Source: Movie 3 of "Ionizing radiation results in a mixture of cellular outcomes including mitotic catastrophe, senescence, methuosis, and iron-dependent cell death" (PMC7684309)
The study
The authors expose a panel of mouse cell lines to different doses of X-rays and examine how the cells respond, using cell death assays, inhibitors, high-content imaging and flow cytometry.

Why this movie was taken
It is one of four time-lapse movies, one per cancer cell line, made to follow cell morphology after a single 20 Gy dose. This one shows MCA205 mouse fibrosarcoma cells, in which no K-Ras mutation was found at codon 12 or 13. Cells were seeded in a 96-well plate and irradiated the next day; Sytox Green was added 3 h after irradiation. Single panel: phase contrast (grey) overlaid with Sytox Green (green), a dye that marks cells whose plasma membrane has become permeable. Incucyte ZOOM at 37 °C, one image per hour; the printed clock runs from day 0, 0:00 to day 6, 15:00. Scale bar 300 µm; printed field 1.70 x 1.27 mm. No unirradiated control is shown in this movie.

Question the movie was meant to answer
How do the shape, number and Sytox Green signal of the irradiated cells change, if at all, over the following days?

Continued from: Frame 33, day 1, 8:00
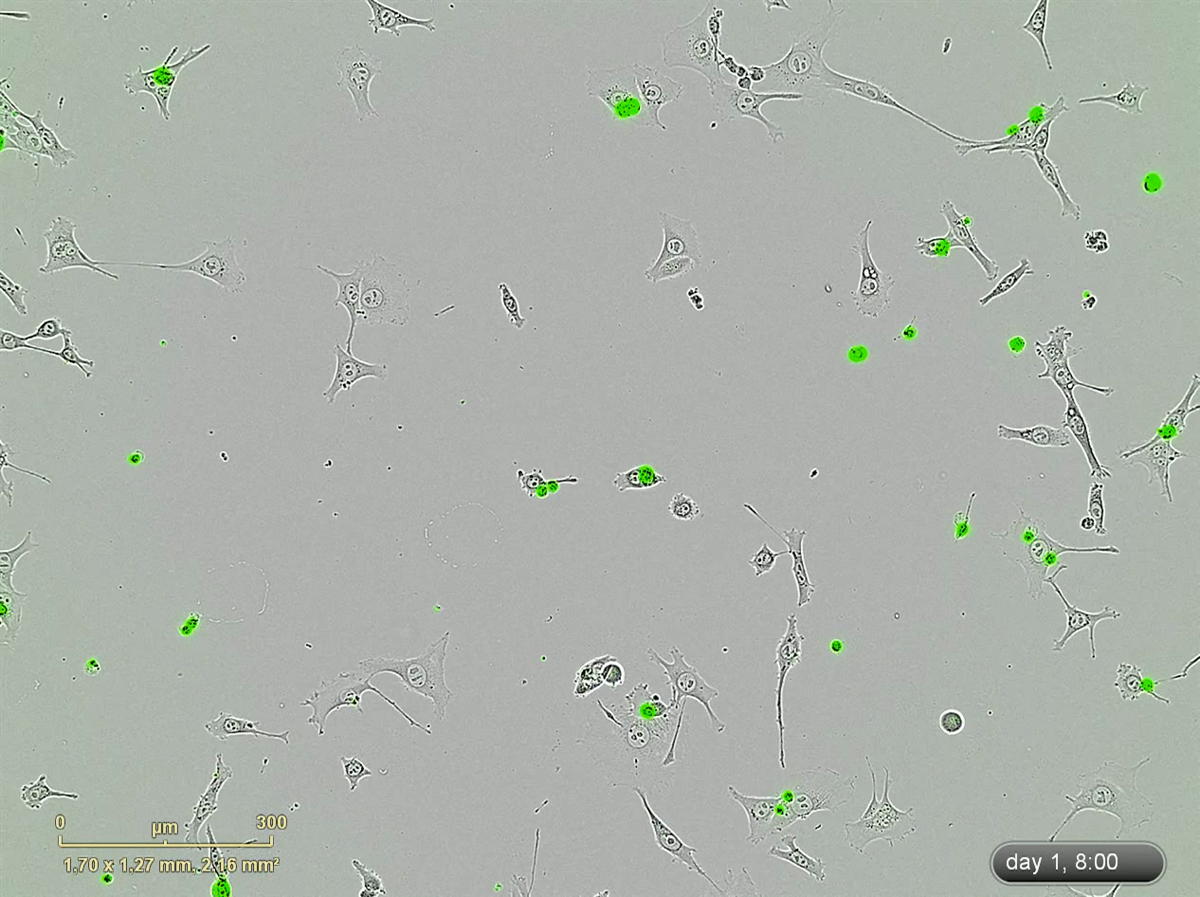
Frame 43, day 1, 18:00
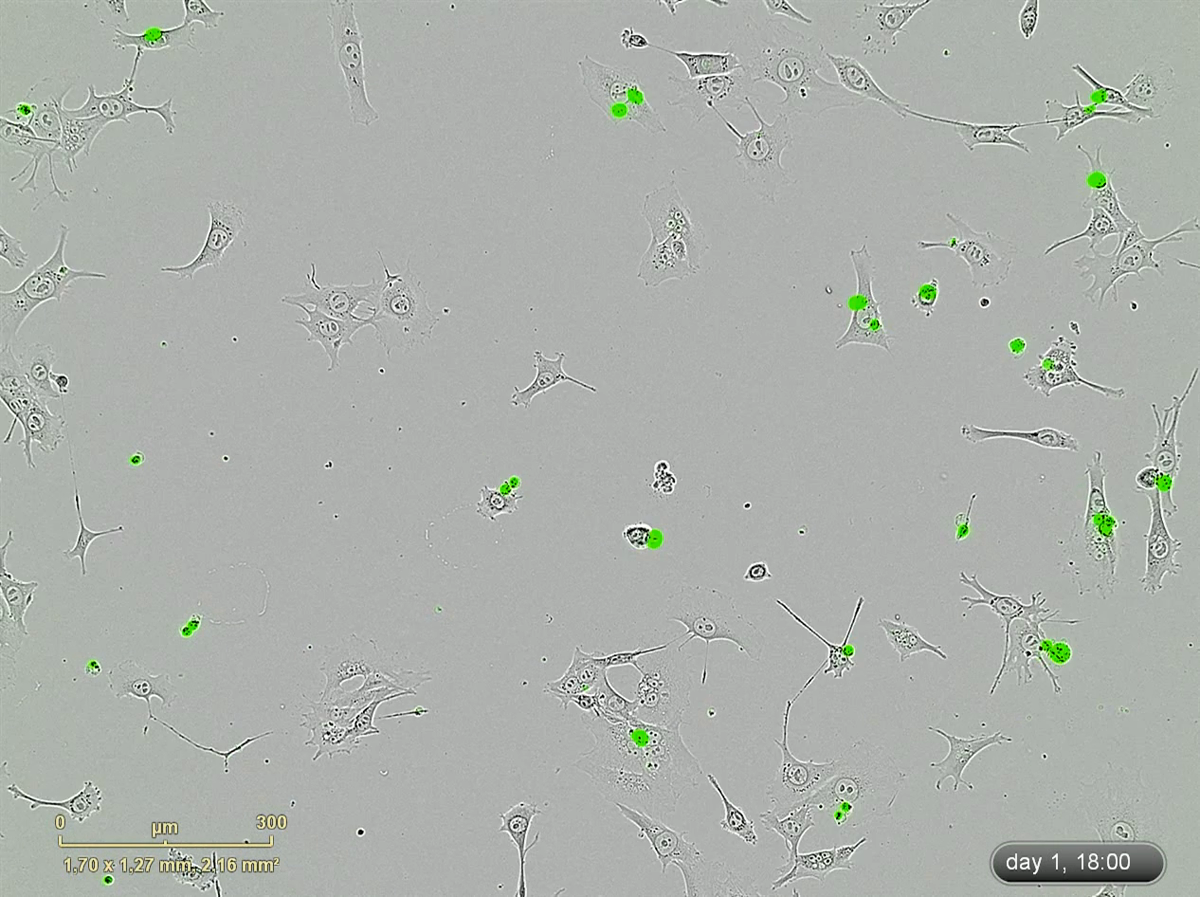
Some MCA205 cells are still dividing a day and a half after 20 Gy, but many other mitosis-like attempts end in enlarged, undivided cells. The lower-right sphere becomes two adjoining bodies at 9:00 and two spread cells by 10:00, which move apart by 12:00, so this is a completed division. The blebbed cell at upper right re-spreads at 9:00 but ends at 11:00 as one spindle with a small round body on a thread, perhaps a very unequal split. The blebbed cell at the top flattens by 9:00, and the compact spindle beside the lower cluster gives way to granular, spread cells by 13:00. At right, a spread cell balls up between 14:00 and 16:00, blebs at 17:00 and is flattening by 18:00 beside a Sytox spot that is probably cargo. Blebbing alone is therefore not death here.

In several flattened cells, clusters of small round bodies replace the single nucleus, probably fragmented nuclei after failed mitosis. In p53-mutant mouse fibroblasts, nuclear fragmentation begins about 24 hours after 10 Gy and reaches about 80% of cells by 48 hours (PMC1479380). Unstained cells have risen only from about 65 to about 80, while the area they cover has roughly tripled, so growth has outrun division.

Death remains scattered. Near the centre, a cell that was flat at 17:00 is a lumpy cluster at 18:00, still excluding the dye. Right of centre, a living cell gathers two previously separate Sytox-positive corpses by 13:00, by adhesion or engulfment.

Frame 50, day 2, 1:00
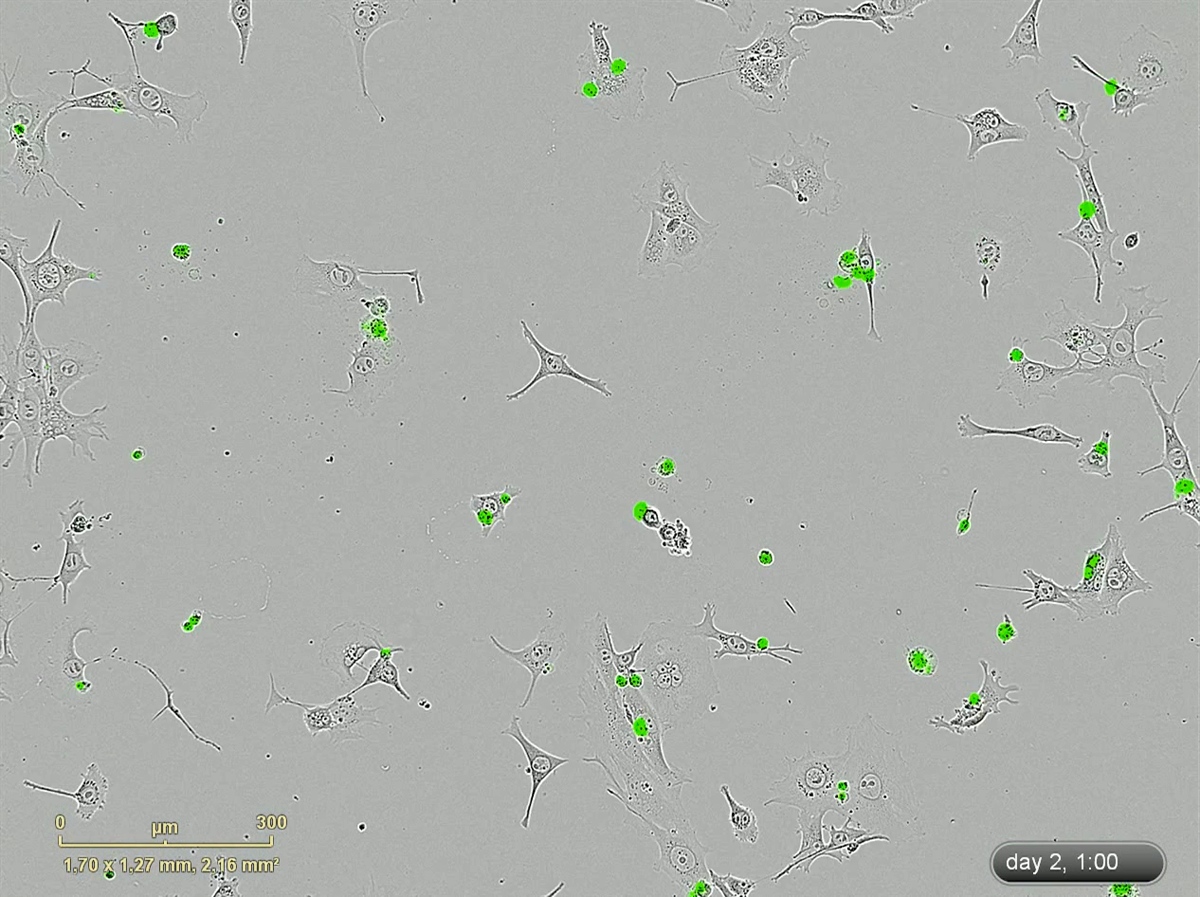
Delayed death now begins in earnest, and several MCA205 cells reach it or approach it through a visibly failed mitosis. Left of centre, a broad cell with one large nucleus rounds by 19:00, separates into about three small granular lobes by 22:00, collapses into a lumpy clump at 0:00 and takes up Sytox by 1:00. That sequence fits mitotic catastrophe, probably a multipolar division, though spindles and chromosomes are unseen. Other cells collapse without an obvious mitosis: at lower right a cell narrows, rounds by 22:00 and stains by 0:00, and a compact cell below centre blebs at 22:00 and stains at 23:00. At left, a spread cell becomes a stained body amid scattered fragments within an hour, between 21:00 and 22:00, which looks more lytic. These were living, spread cells, so seeding losses no longer explain the trend, though radiation as the cause still lacks a control.

Rounding remains survivable. Near the top, one cell is a sphere at 19:00, blebs at 20:00 and is flat by 21:00; its broad neighbour, which had looked arrested, does the same between 22:00 and 1:00. A left-edge cell follows the same course. All re-flatten as granular cells, which suggests mitotic slippage or failed cytokinesis. A second sphere near the top re-spreads into two unequal, adjoining lobes, the larger with several small nuclear bodies.

Stained bodies rise from about 25 to 34, while roughly 80 cells remain unstained.

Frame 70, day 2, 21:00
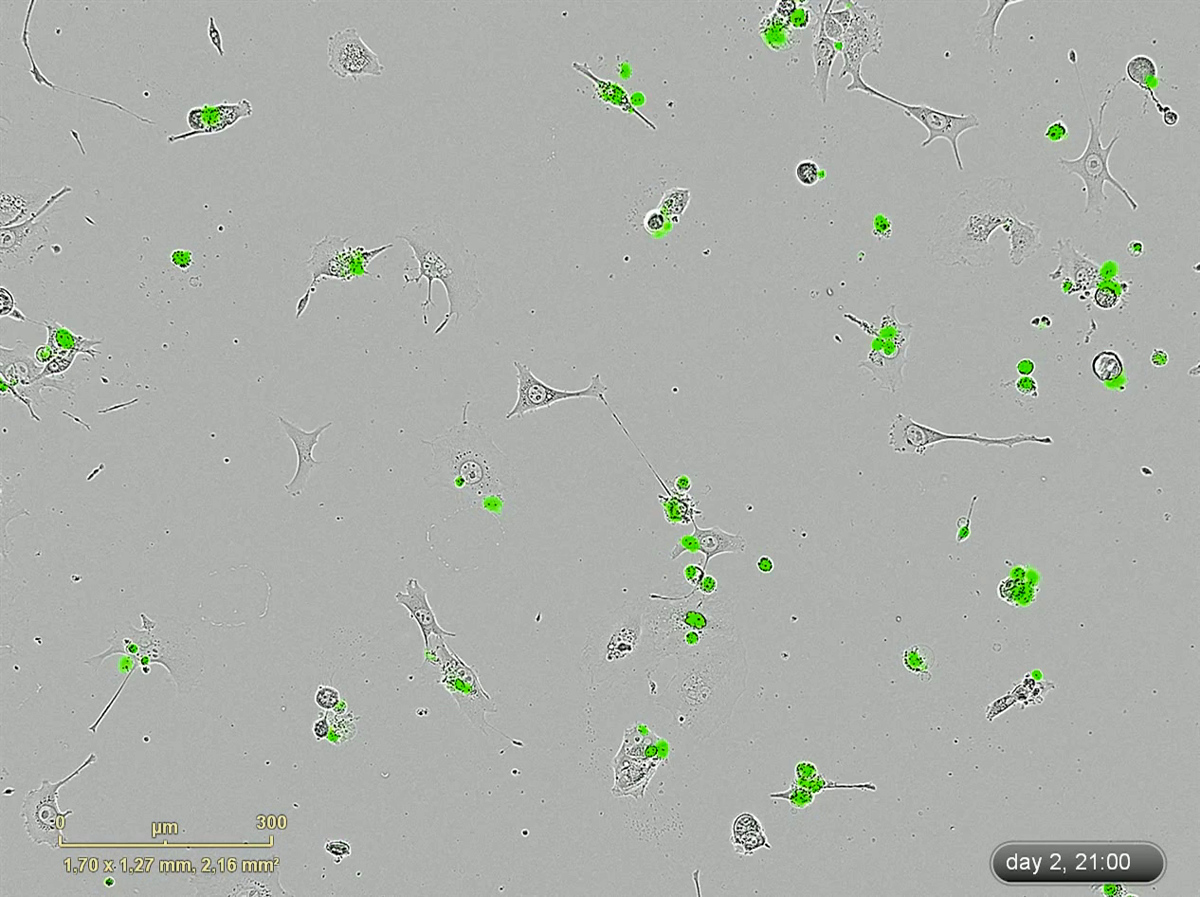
The MCA205 population is now shrinking fast: about 80 unstained cells at 1:00 have fallen to roughly 35 spread cells by 21:00, while Sytox-positive bodies rise from about 34 to 52. Failed mitosis is visibly one source. Near the top, the two unequal lobes left by a sphere merge into a single broad cell with about three nuclear bodies by 4:00, as expected when cytokinesis regresses. Below centre, a broad cell with one nucleus at 2:00 is a sphere at 4:00, blebs at 5:00, and flattens undivided and granular from 6:00 to 10:00. It then contracts and joins a stained clump by 13:00. In irradiated glioma lines, multinucleation of this kind precedes delayed death (PMC3130665).

The final collapse takes different forms. The very flat neighbour of that cell is spread at 4:00, lumpy at 5:00 and stained at 6:00. At right, a stellate cell carrying a corpse is still spread at 5:00 but a swollen, Sytox-positive body amid scattered fragments at 6:00, so membrane failure can come within an hour and may be lytic. At lower left, a broad cell breaks into round bodies more slowly, mostly excluding the dye at first. The left-edge and lower clusters thin out, though some of that loss may be migration or detachment.

Meanwhile, a compact corpse-bearing cell left of centre has flattened into a broad cell with a prominent nucleus, and a long-tailed spindle at right persists throughout. Probable arrest with growth is no guarantee of lasting survival.

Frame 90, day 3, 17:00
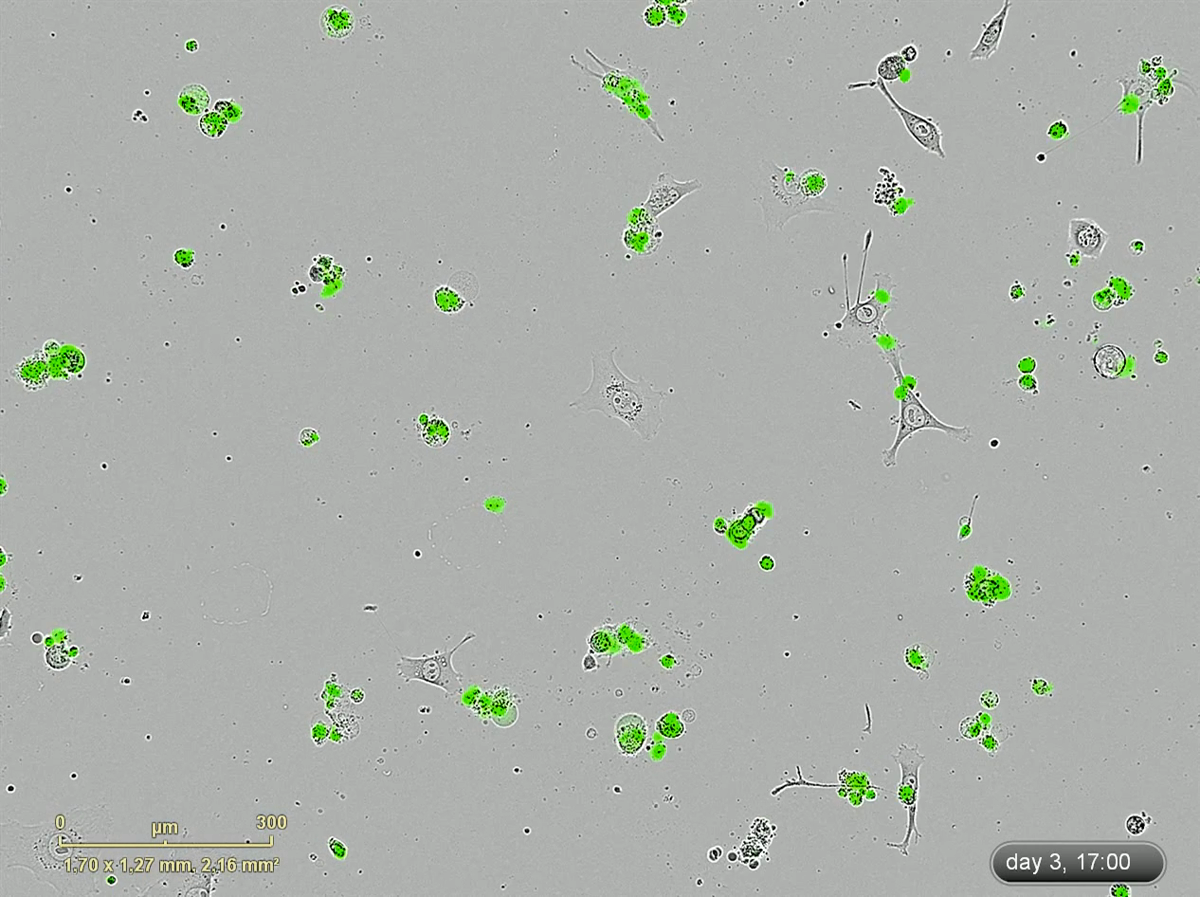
Delayed death is now removing most of the remaining MCA205 cells, including enlarged ones that looked like stable survivors. The broad cell left of centre with the prominent nucleus is spread at 4:00, a sphere at 5:00, blebbed at 6:00 and Sytox-positive by 7:00. Above it, a flat cell with several nuclear bodies, still spread at 0:00, is a sphere by 4:00 and also stained by 7:00. At upper left, another flat, granular cell rounds by 0:00 and stays round and unstained through 7:00. It then partly re-spreads around large clear vacuoles, breaks up at 12:00 and stains at 13:00. That long delay could follow a prolonged, failed mitosis, but a slow vacuolating collapse is also possible. Arrest with growth therefore seems only to postpone death in these cells.

About a dozen spread cells remain, and several are still motile. The long-tailed spindle retracts its tail and meets a corpse-laden neighbour; by 17:00, corpses strung between them sit against its own process. That handover again favours surface adhesion over engulfment. The central cell extends, contracts and finally flattens, without visibly dividing.

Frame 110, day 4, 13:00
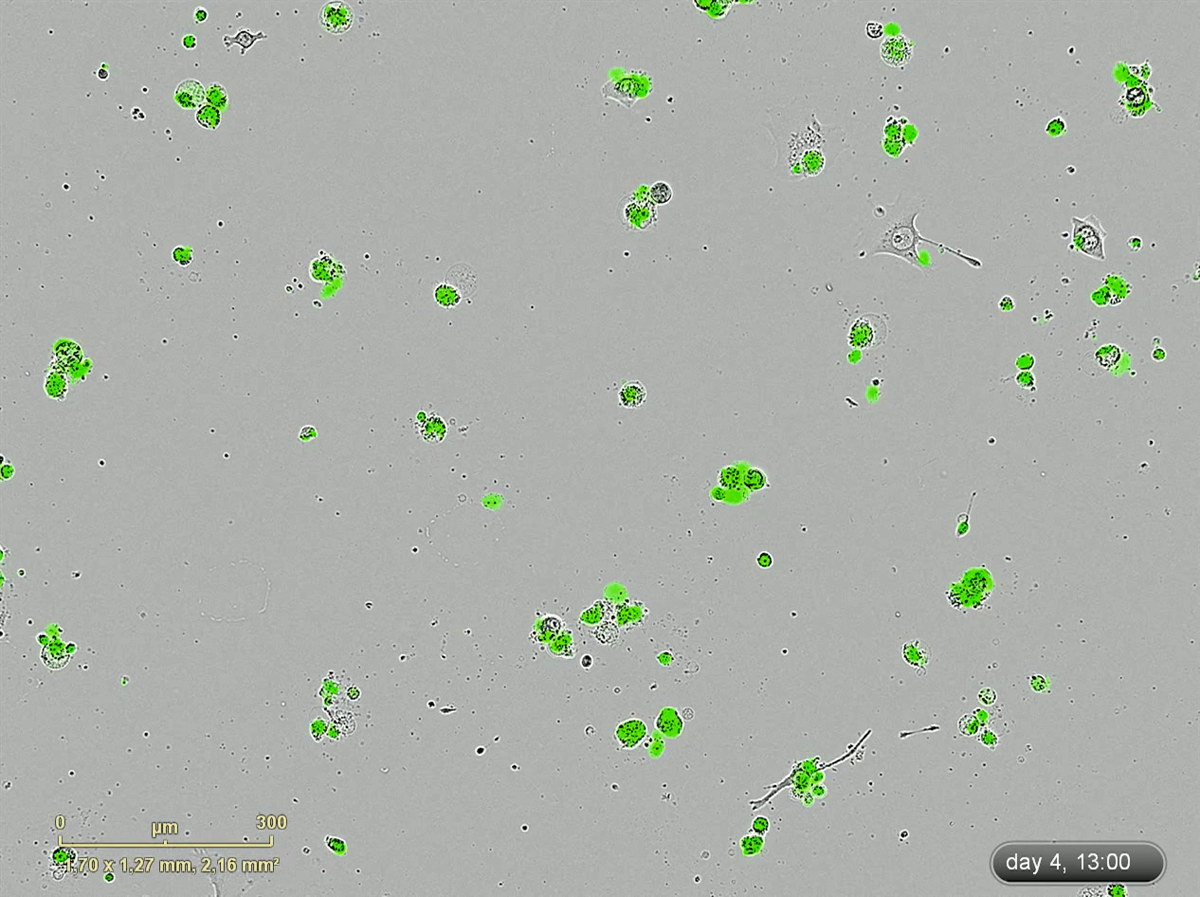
Delayed death is now close to eliminating the MCA205 population: of about a dozen spread cells, only a handful still look alive. The flat central cell is spread at 1:00 but a Sytox-positive body amid scattered fragments at 2:00, so its collapse and membrane failure take no more than an hour. The left-hand cell of the corpse-sharing pair takes longer: stretched at 3:00, a sphere at 5:00, blebbed at 6:00 and stained by 7:00. The tailed spindle near the top is still stretched at 5:00, lumpy and mostly excluding the dye at 6:00, and stained by 8:00. A visible blebbing stage before staining fits apoptosis with secondary membrane failure, whereas the central cell looks more abruptly lytic.

Rounding is still not always fatal. A flat corpse-bearing cell near the top is a smooth sphere at 6:00 and 7:00, blebs at 8:00 and is flat and granular again by 9:00, undivided, much as in earlier failed mitoses.

Contact does not synchronise death: the other member of that pair migrates off with a corpse attached and re-spreads around a prominent nucleus. Motility gives no protection either. The corpse-laden cell at lower left crawls until about 10:00, then rounds up by 11:00. Its fate is open. I see no division replacing these losses, so cells probably fail one by one as individual damage or aborted mitoses catch up with them.

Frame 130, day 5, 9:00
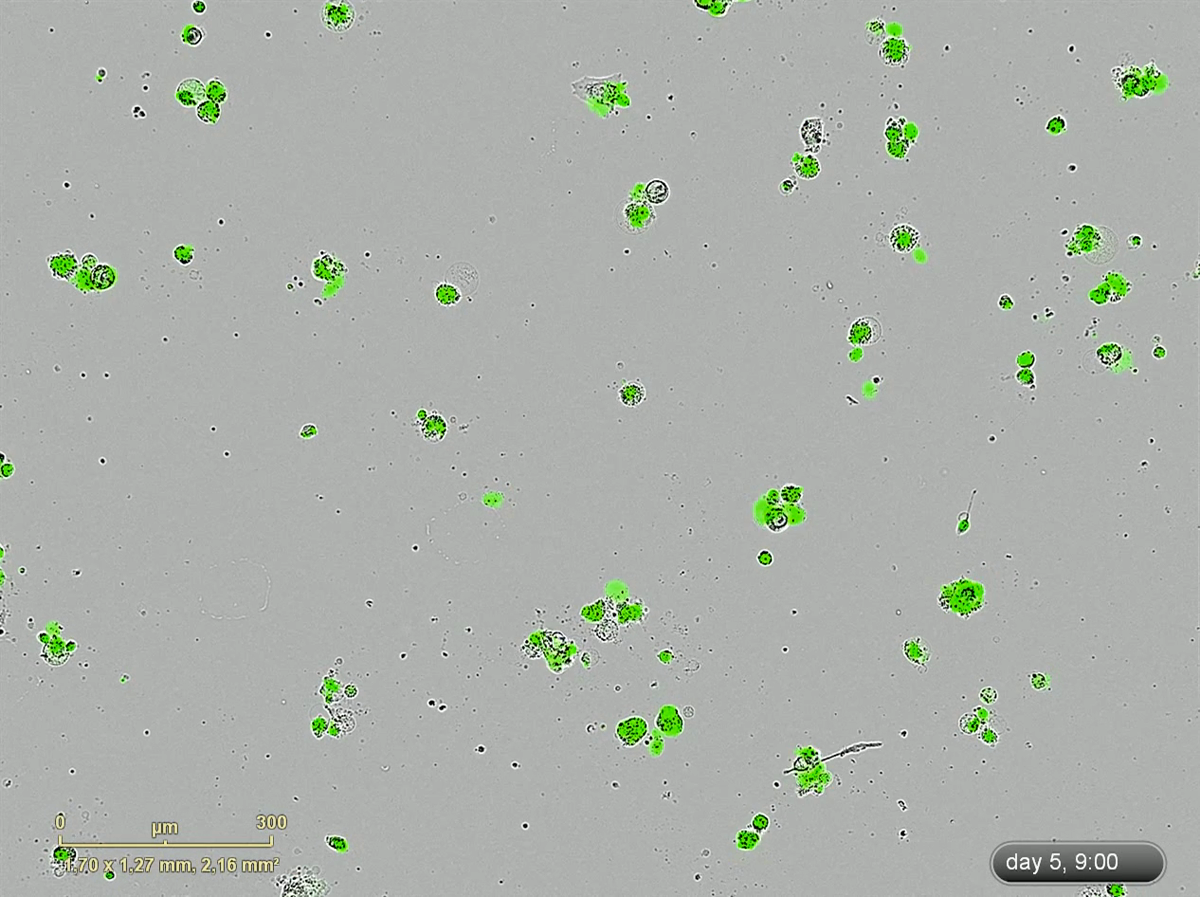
Delayed death is using up the last MCA205 survivors, and the final collapse takes different forms. The prominent-nucleus cell at upper right is spread at 14:00, a sphere at 15:00 and taking up Sytox by 16:00, so surviving the loss of its partner bought it little time. Its right-hand neighbour stays spread until 19:00, then puts out large clear blebs at 20:00 and stains strongly by 21:00. Such ballooning probably reflects failed osmotic control and membrane detachment from the cortex, in secondary or primary necrosis. The small stellate cell at upper left retracts its long process at 17:00 and becomes a compact body pressed against a corpse; with the corpse overlapping it, its own dye uptake is unclear.

Contractility and adhesion outlast this in a few cells. The corpse-laden central cell re-extends into a spindle, then rounds again by 3:00. The left-edge cluster shifts roughly 130 µm while nearby corpses stay put, so a live cell probably hauls it. A broad, granular cell toward the upper right, which had rounded and re-flattened before, shrinks but still excludes dye. I see no clear division.

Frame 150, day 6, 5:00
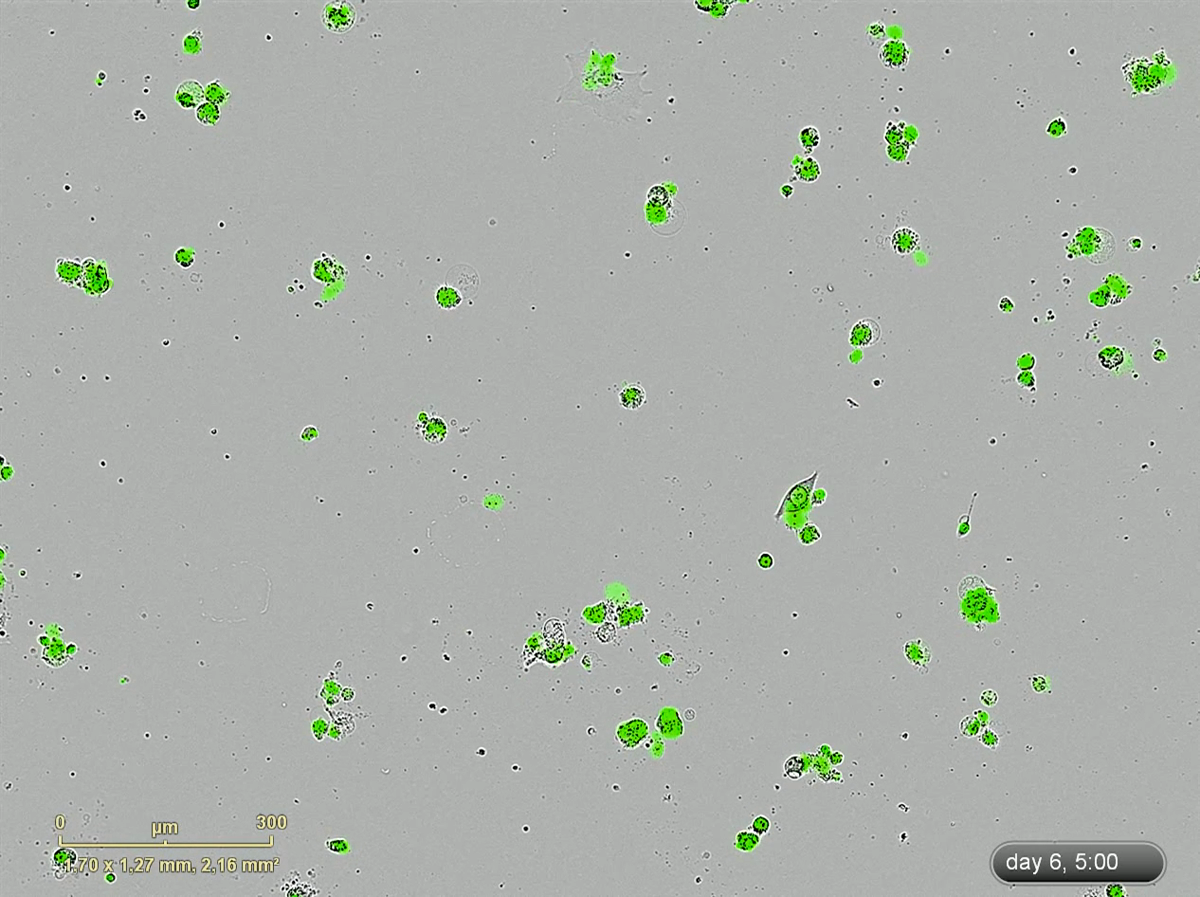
Two of the last MCA205 survivors rebuild their spread shape, so their rounding or compactness was not terminal. The corpse-laden central cell stays round through 16:00, puts out a process by 19:00 to 22:00 and becomes an angular, then spindle-shaped cell by 5:00. Near the top, a compact corpse-laden cell unfolds broad, thin lamellae. Such re-spreading needs actin assembly, new adhesions and energy. Sytox over these cells therefore probably belongs to attached or engulfed corpses rather than failed membranes.

Loss continues elsewhere. The granular cell at upper right condenses and stains by 10:00. At lower right, the cell with a long process retracts it by 23:00 and ends as a dark sphere among its corpses, still excluding dye; its fate is open. I see no clear division, so re-spreading reflects persistence rather than regrowth.

One small corpse right of centre fades slowly, then is gone within an hour by 2:00. A similarly faint body lies beside the central cell in that one frame, so the corpse probably detached and drifted off. Sytox therefore undercounts older deaths.

